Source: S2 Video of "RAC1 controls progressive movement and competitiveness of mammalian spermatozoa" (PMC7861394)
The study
The authors ask whether signalling by the small GTPase RAC1 plays a part in mammalian sperm motility. They treat sperm with drugs that block RAC1 activation, compare mouse genotypes, and measure swimming by computer-assisted sperm analysis (CASA).

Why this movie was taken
It is one of a dose series (control, 5, 25 and 50 μM). It shows wild-type (+/+, C57BL/6J) mouse sperm from the cauda epididymis after 30 min at 37°C in capacitating medium with 5 μM NSC23766, the lowest dose. Single panel, 4x dark-field, no fluorescent marker; sperm appear bright on a dark ground. 90 frames at 60 per second, 1.5 s in all; no scale bar or clock. CASA software overlays head tracks: blue (looks cyan), progressive (straightness > 50% and average path velocity > 50 μm/s); green, motile but less progressive; red, immotile; yellow, late tracks (begun after the first 10 frames, excluded). Complete tracks appear already drawn in the first frame. Pale tracks at the edges and the blue rectangle are not explained.

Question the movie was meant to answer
How do wild-type sperm move, and what paths do they take, at this dose of the drug?

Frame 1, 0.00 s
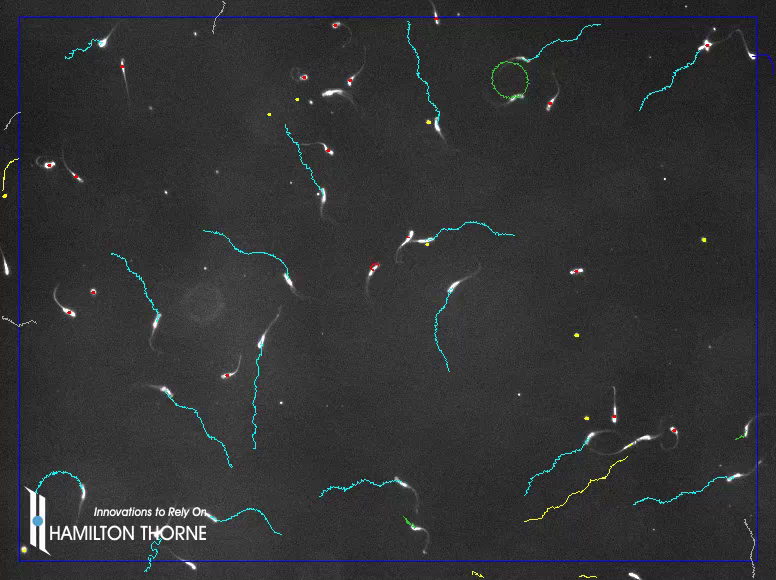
Mouse sperm, released from the cauda epididymis and held for 30 min in capacitating medium, are swimming by flagellar beating, although many heads go nowhere. Each cell has a compact head, a midpiece packed with mitochondria and a long tail. In mammalian sperm generally, axonemal dyneins bend the tail using ATP from glycolysis and respiration; bicarbonate-driven cAMP/PKA signalling and calcium entry through CatSper tune the beat. RAC1 is a GTPase best known for controlling actin; in mouse sperm it acts through the kinase PAK4 on actin in the head during capacitation [PMC9142561]. NSC23766 blocks its activation by exchange factors such as Tiam1 and Trio, so this low dose probes whether motility depends on RAC1.

The population is mixed: roughly as many sperm carry progressive tracks as immotile marks. Since complete paths are pre-drawn, they already show that most progressive cells travel about five bright-body lengths (head plus midpiece) in 1.5 s, along routes that keep a general direction but often weave from side to side. A finer zigzag on top fits the head yawing as the tail bends to each side. One sperm traces a nearly closed circle and so gains little ground, perhaps through an asymmetric beat. Several immotile sperm have bent or curled tails, but a stationary head does not prove a silent flagellum. Without the control, none of this can be attributed to the drug.

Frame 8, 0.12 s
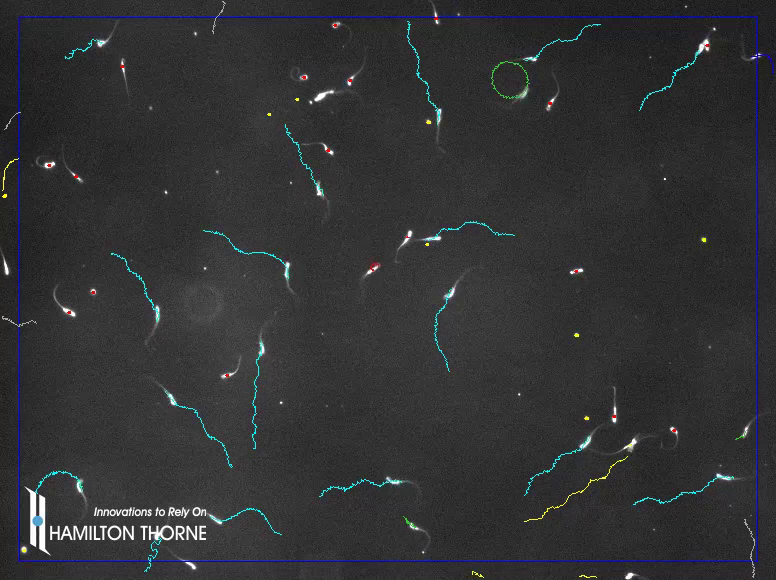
The progressive sperm are turning flagellar bends into forward travel. In 0.12 s each gains roughly half the length of its bright body along its drawn path, a pace that fits the full track length and suggests fairly steady swimming. Their tails change curvature and their heads swing by 10–30° between neighbouring frames, supporting yaw as the source of the fine zigzag. At this scale viscosity dominates, so a sperm moves only while dynein-driven sliding keeps bending the tail.

The circling sperm covers about a twelfth of its loop, enough for one turn in about 1.4 s. Its engine is therefore working, but thrust is probably biased to one side.

One sperm marked immotile, near the centre, swings its body and tail while its head barely shifts. Its axoneme is probably still active, with the head perhaps stuck to the glass, though passive turning is possible. A sperm near the top with a strongly bent tail, carrying no full track, tilts as it beats but also moves forward by about half a bright body, so it is swimming free. Most other immotile-marked cells keep the same tail shape, consistent with quiescent or dead flagella.

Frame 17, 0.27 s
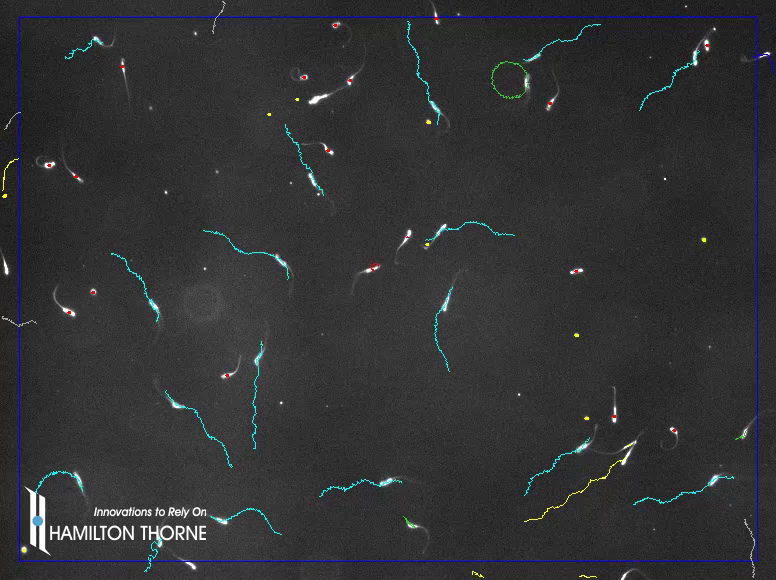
The progressive sperm keep up their pace, most advancing about half the length of the bright body, so dynein-driven bending is sustained over successive beats. That body is probably head plus midpiece, since a mouse head is only about 8 μm long.

A progressive sperm near the centre swings its body from nearly along its path to steeply across it, by about 50° in roughly 0.05 s, as it enters the upward leg of its track, and then holds that tilt. Its flagellum is probably steering through a larger bend to one side. The circling sperm turns about another tenth of its loop, matching the earlier rate of about 1.4 s per turn and supporting a persistent thrust bias.

At upper right, a swimmer pulls clear of its immotile-marked neighbour, which stays put. The immotile-marked sperm near the centre goes on pivoting in the same direction as its tail curves, with a small frame-to-frame rocking on top, strengthening the case for an active, tethered flagellum.

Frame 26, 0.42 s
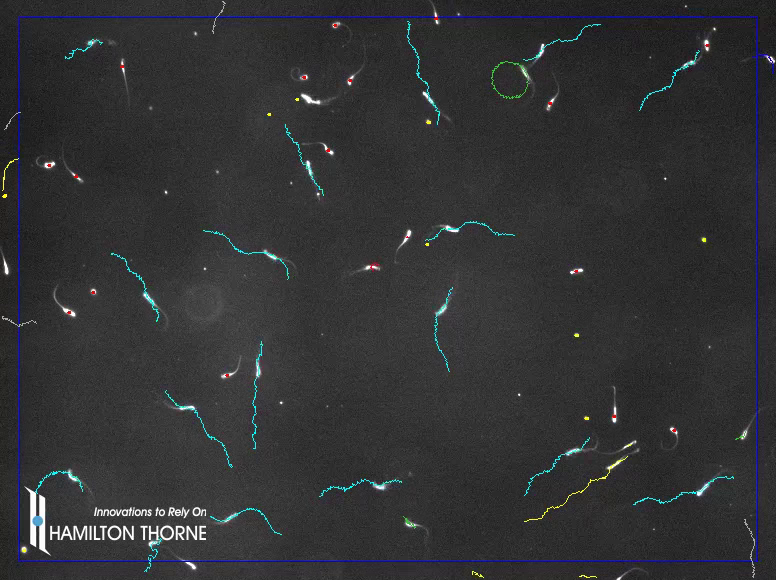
The progressive sperm keep converting flagellar bending into steady travel, and the central swimmer now steers back. Its body turns from steeply across the path, through alignment, to slightly past it on the other side, about 65° in 0.15 s, while smaller swings of 10–20° flick it from frame to frame. The slow turn and the quick flicker are probably two processes: the flicker is the beat-related yaw, and the turn is a change of side bias that makes the path weave. In other recordings, mouse sperm build straight average paths from alternating left- and right-biased episodes separated by rolls about the long axis [PMC4354980]; rolling itself is not resolved here.

The immotile-marked sperm near the centre also combines the two motions. It rocks by some 10° between frames, yet its body keeps turning the same way around an almost stationary head, now about 50° from where it began. Passive drift is unlikely: the axoneme is probably beating with a constant bias while the head is stuck.

At lower right, a sperm with a late track swims clear of the neighbour it overlapped. It moves vigorously despite being excluded; the overlap perhaps delayed its detection. The circling sperm completes about another tenth of its loop, so its thrust bias persists.

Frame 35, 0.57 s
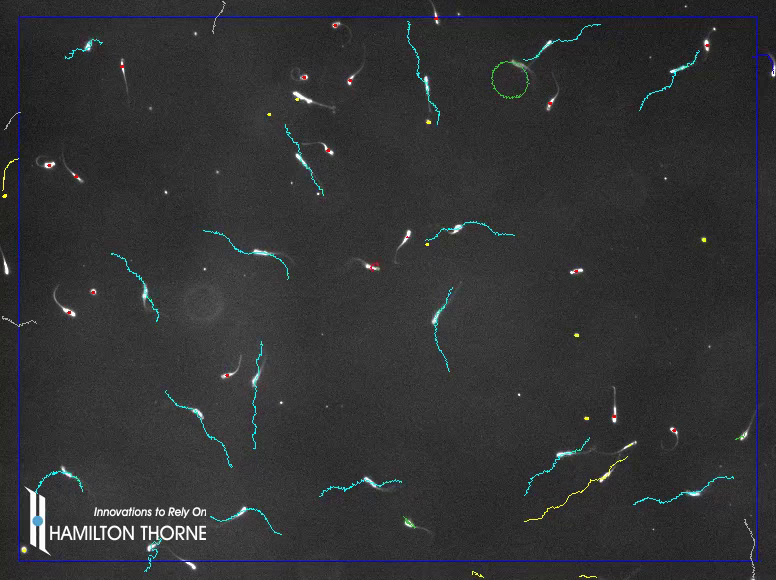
The flagella keep beating through further bends, and the progressive sperm go on gaining ground at much the same pace. The swimmer just right of centre shows that the change of heading can be abrupt: its body stays nearly aligned with its path for more than 0.1 s, then swings about 50° across it within a single frame. This repeats the tilt it took up just before 0.27 s, so its heading alternates from one side to the other with a period of about 0.35–0.4 s, much slower than the frame-to-frame yaw.

The strongly bent sperm near the top unfolds from a hooked shape to a nearly straight one, its tail sweeping to the other side, and its front end meanwhile advances by about half a bright body. It is therefore swimming, not stuck. Such a deep bend resembles hyperactivation, which calcium entry through CatSper promotes in capacitating sperm, but one bend cannot establish it.

The immotile-marked sperm near the centre again bends its tail and turns a little further around its fixed head, so "immotile" here means no travel, not a silent axoneme. The circling sperm covers about a tenth of its loop, keeping its bias.

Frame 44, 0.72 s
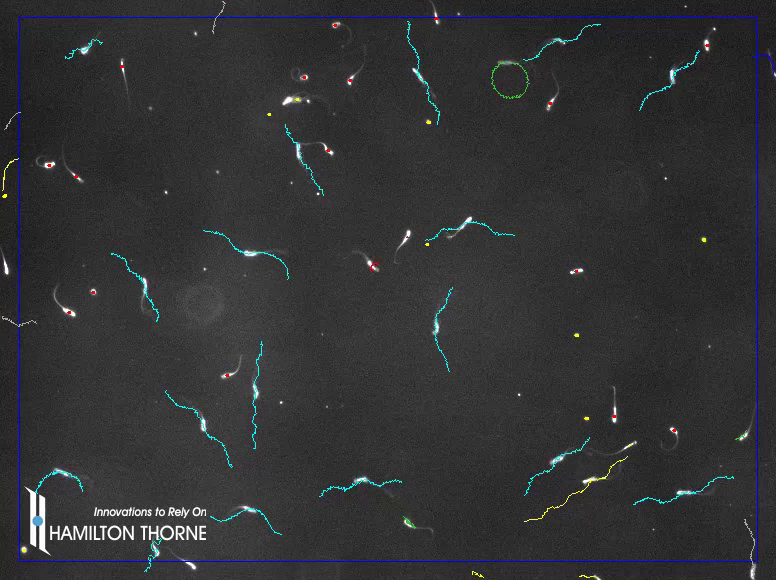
The sperm keep beating while still gaining ground. The progressive sperm below the hooked cell swings its body by 20–30° to and fro about its path every one or two frames, several times within 0.1 s. That puts the yaw at about 20 Hz or faster, close to what 60 frames per second can resolve. Mouse sperm at 37°C beat at about 8 Hz at rest and up to about 18 Hz when cAMP is raised [PMC4298566], so these flagella are probably well activated. Its head now meets the tail of an immotile-marked neighbour, whose shape does not change, consistent with a passive flagellum.

The hooked sperm arches again over this interval, its head and midpiece curling back from the straight form at 0.57 s, and it advances as it turns. It carries a small late-track mark, so the software did detect it. Its body holds nearly twice the light of other swimmers and looks forked for a moment near 0.70 s, so it could be two sperm travelling together; deep bending in this one cell cannot be read simply as hyperactivation.

The immotile-marked sperm near the centre turns further around its head, and the circling sperm turns about another tenth of its loop, holding its thrust bias.

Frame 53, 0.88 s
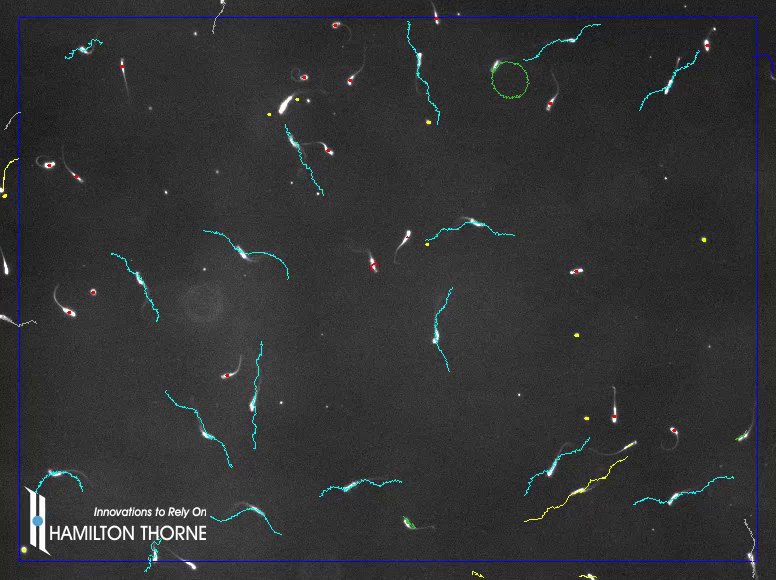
Two progressive sperm now change heading rather than merely yaw. The swimmer just right of centre rotates through about 70° in 0.15 s as it crosses the crest of its arched track, ending aligned with the descending leg; the one to its left turns by about 40° where its path bends. Quick beat-related yaw rides on each turn. Small left-right differences in bending can curve a path, and reversing the side that bends more, perhaps by rolling over, would make it weave as these tracks do.

The hooked sperm opens again, its head and midpiece turning gradually out of the arch while the tail stays curved and the cell moves on. Its heading last lay this way at about 0.2 s and swung to the opposite limit near 0.55 s, so the slow cycle takes roughly 0.7 s or longer. That is too slow to be the flagellar beat itself, because its tail changes shape from frame to frame as well.

The swimmer below slips past its immotile-marked neighbour's tail without being caught. The tethered central sperm keeps turning around its head in the same direction, and the circler advances about another tenth of its loop.

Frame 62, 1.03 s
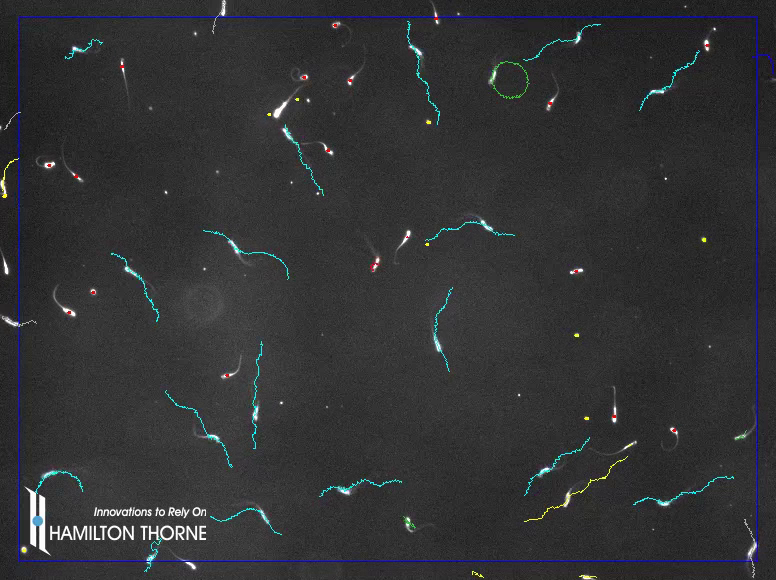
The progressive flagella still drive travel, but not all equally well. The sperm at upper left has so far gained only about half the distance of most others, in line with its short, crooked track, so one progressive label spans a range of thrust or swimming efficiency. Body swings remain rapid: the leftmost of the mid-field swimmers tilts by 10–30° and back within two or three frames, repeatedly, while its mean heading drifts more slowly. The fast yaw and the slow weave are thus visible in the same cell.

The hooked sperm finishes straightening, its tail drawn out in line behind it as it moves forward. Its heading has returned to the side it had reached by about 0.2 s, so one full slow swing takes about 0.75–0.8 s. It is a swimmer with a wide weave; whether hyperactivation, an abnormal tail or a joined partner widens it remains open.

The tethered central sperm's body has now turned about 150° from its starting direction, and the circler covers another tenth of its loop, so both axonemes stay active with a constant bias. Most other immotile-marked tails keep their shape.

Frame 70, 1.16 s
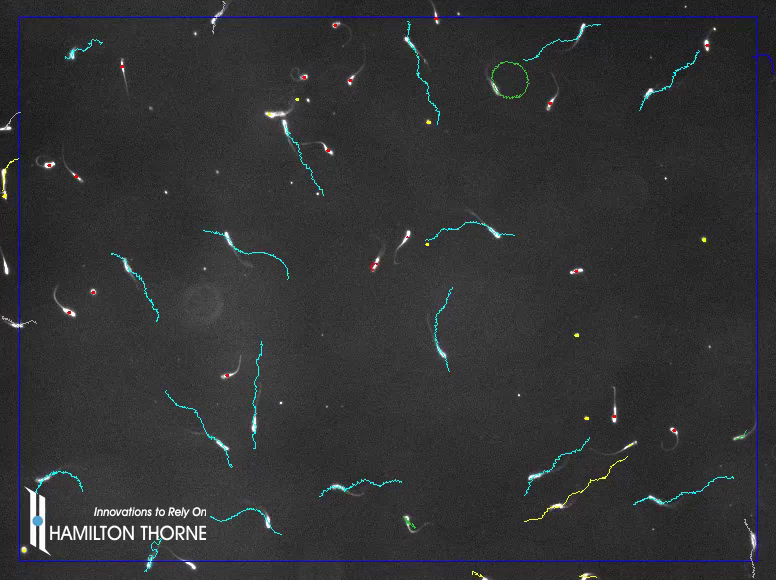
The progressive sperm still advance by rapid, repeated bending, and the leftmost mid-field swimmer turns while it beats. Its mean heading swings by about 35° over the interval, following a bend in its track, and single-frame swings of up to about 30° ride on this turn. Its yaw is probably near or above 20 Hz, but 60 frames per second samples it too sparsely to give a firm beat frequency.

The hooked sperm holds its straight form only briefly. From about 1.08 s its head end swings outward while its tail lags, kinking the cell between midpiece and tail. A new turn to the other side is thus starting soon after extension, which argues against a flagellum running down. Its front end still advances by about half a bright body, so this is weaving during travel and not bending on the spot.

The swimmer below closes to within a fraction of a body length of this cell, at the end of its own drawn track. The software probably loses it there as the two images merge, so the short track need not mean it stops.

The circler adds about a tenth of its loop, and the tethered central sperm keeps turning around its head.

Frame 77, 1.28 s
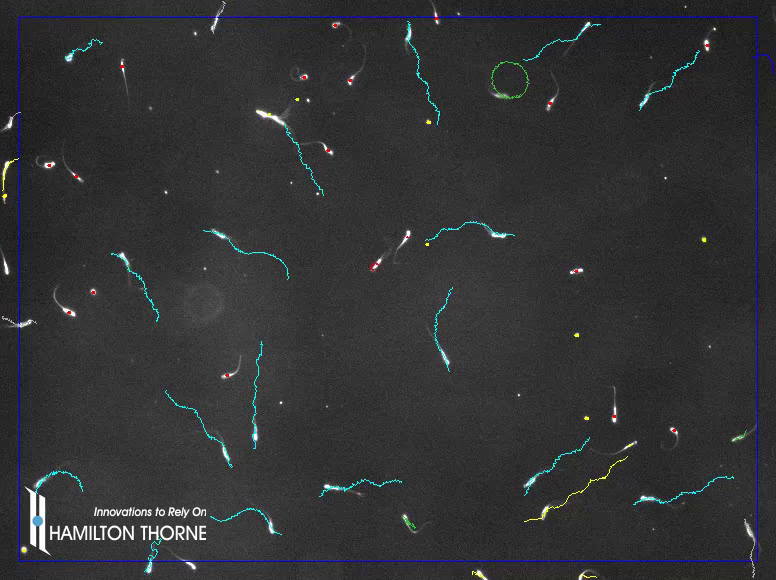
The progressive sperm keep driving forward, and the swimmer below the hooked cell now reaches it. Its bright body runs on beyond the end of its drawn track until its front meets the rear of the hooked cell's bright body, which supports my reading that the software lost it as the images merged rather than because its flagellum stopped. The long bright shape at 1.28 s is two overlapping swimmers: the hooked cell leads, the newcomer joins at an angle behind it, and both tails are still visible just before. Contact is likely, but binding is not shown.

The mid-field swimmer farther right turns out of the descending leg of its arch toward the flat end of its track. Its body shallows gradually for about 0.08 s, swings sharply by about 30° within one frame, then partly back, so beat-related yaw again rides on a slower change of heading.

Near the lower edge, a less progressive sperm keeps a sharp bend in mid-tail while the end of the tail flicks and the head edges forward only slightly. An active flagellum locked into a bend need not yield much travel. The circler adds another tenth of its loop.

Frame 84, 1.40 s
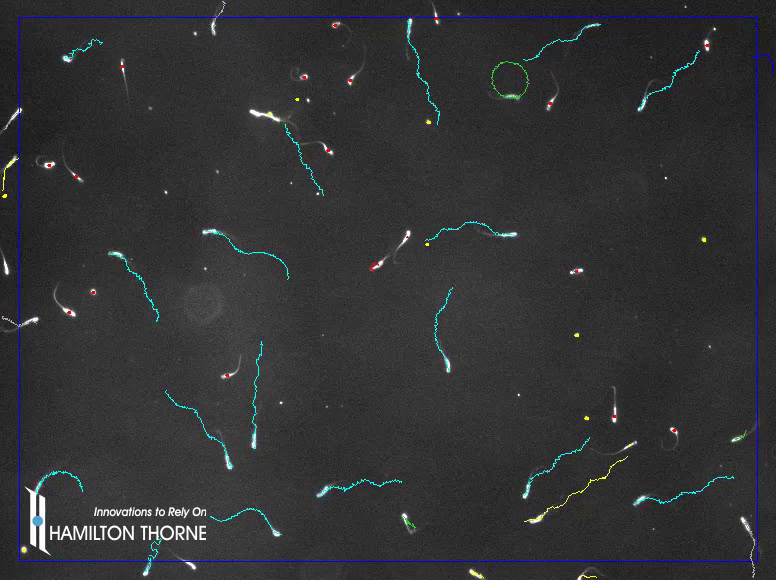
The progressive sperm sustain flagellar thrust almost to the end of the recording, most gaining about half a bright-body length and nearing the ends of their tracks. The swimmer in the lower middle superimposes yaw on a real turn: its body tilts as its path bends, then goes steep, shallower and steep again within about 0.05 s, so the beat stays fast, near the limit of what the frame rate resolves. The late-tracked swimmer at lower right has covered about half as much ground again as most others, so the excluded tracks include the fastest cell in the field.

The two touching swimmers travel on in line, the hooked cell in front and the newcomer close behind. The leading tip moves forward by about two-fifths of a bright body, the pace it had before contact, so the encounter has not slowed it. Whether the cells bind or merely overlap cannot be told.

The circler adds another ninth, bringing my estimates to about one full turn in 1.4 s, as predicted; its thrust bias has persisted throughout. Most immotile-marked tails stay fixed, while the tethered central sperm still turns.

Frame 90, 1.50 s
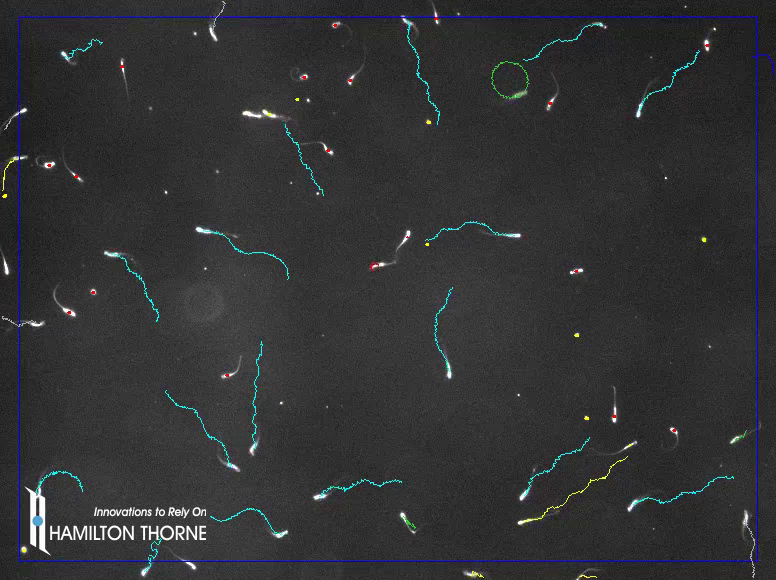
The progressive sperm still convert flagellar beating into travel as the recording ends, most advancing a quarter to half of a bright-body length. The lower-middle swimmer holds a shallower tilt after its turn, while the progressive sperm to its right alternates between shallow and steep tilts within one or two frames, a yaw of about 20 Hz or more that 60 frames per second resolves poorly.

The touching pair now shows two separate bright bodies in line, confirming two swimmers; both shift forward, so contact has not stopped them. The tethered central sperm has turned its body about 220° around its head since the start, and its tail now reaches its immotile-marked neighbour's. The sharp bend seen behind it is where the two tails overlap. The circler adds about another twelfth of its loop, its bias unbroken.

At 5 μM NSC23766, then, many sperm keep a sustained, vigorous beat. In biochemical assays and cultured cells this compound inhibits RAC1 with a half-maximal dose near 50 μM [PMC7154109], so inhibition here may be partial; whether speed or the immotile fraction changed requires the control.

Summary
Mouse sperm swim by dynein-driven bending of the flagellum, which must keep beating because viscosity stops coasting at this scale. From 0.00 to 1.50 s about 17 progressive sperm advance, typically at about four bright-body lengths (head plus midpiece) per second. Two motions add together. Rapid body swings of 10–30°, about 20 Hz or faster and poorly resolved at 60 frames per second, give the fine zigzag. Slower turns of tens of degrees, first to one side and then the other every 0.25–0.8 s, make most paths weave. A few cells do not alternate: one completes a circle in about 1.4 s, a progressive sperm at lower left turns about 170° along an arc, and one immotile-marked sperm near the centre turns its body about 220° around a fixed head. Most other immotile-marked sperm keep their tail shape throughout. The "hooked" sperm travels steadily at about three-quarters of typical speed; a second sperm catches it at about 1.2–1.3 s, and both keep moving.

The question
At 5 μM NSC23766, many wild-type sperm swim progressively with vigorous, sustained beating, mostly along weaving, finely zigzagging routes that hold a general direction. A similar number are marked immotile (about 18, some perhaps not whole sperm), and only a few move with little net progress. The movie clearly answers how these sperm move and what paths they take: compare positions at 0.00, 0.42, 0.88, 1.16 and 1.50 s, and see the circler in the same frames. By itself it does not show whether the drug or RAC1 matters. In the companion fields, one per condition, movers followed for most of the recording that turn through more than 250° number 1 of 18 in the control, 1 of 18 here, 7 of 22 at 25 μM and 20 of 37 at 50 μM. Circling therefore rises with dose in these fields, and this lowest dose still resembles the control. Replicate fields, CASA values and proof that RAC1 activation fell are still needed.

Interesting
First, persistent turning may be the state to watch. In other recordings, mouse sperm that do not roll swim in circles, and the side on which the flat head lies sets the direction, for tethered cells too [PMC4354980]. The circler and the tethered sperm here turn in opposite senses, as two cells lying on opposite faces would. I am confident of the turning, less so of the missing roll. High-speed imaging of head orientation and tail curvature across the doses would test whether the drug suppresses rolling or makes the beat more asymmetric.

Second, the hooked sperm combines a wide, slow weave (about 0.75 s per cycle) with real travel and fast tail movement. It holds nearly twice the light of other swimmers, so it could be two sperm joined; hyperactivation or an abnormal tail are alternatives. Longer, faster recordings at higher magnification and calcium imaging could separate these.

Third, most cells either swim well or do not travel, although swimmers differ about threefold in path speed and the fastest carries an excluded late track. The control field has more immotile marks (about 39), so these cells need not reflect the drug; they may have been damaged during collection, stuck, or lacked an activating signal. I am moderately sure of the split, not of its cause. Viability dye, ATP measurement and bicarbonate or cAMP rescue, alongside untreated sperm, would test it.

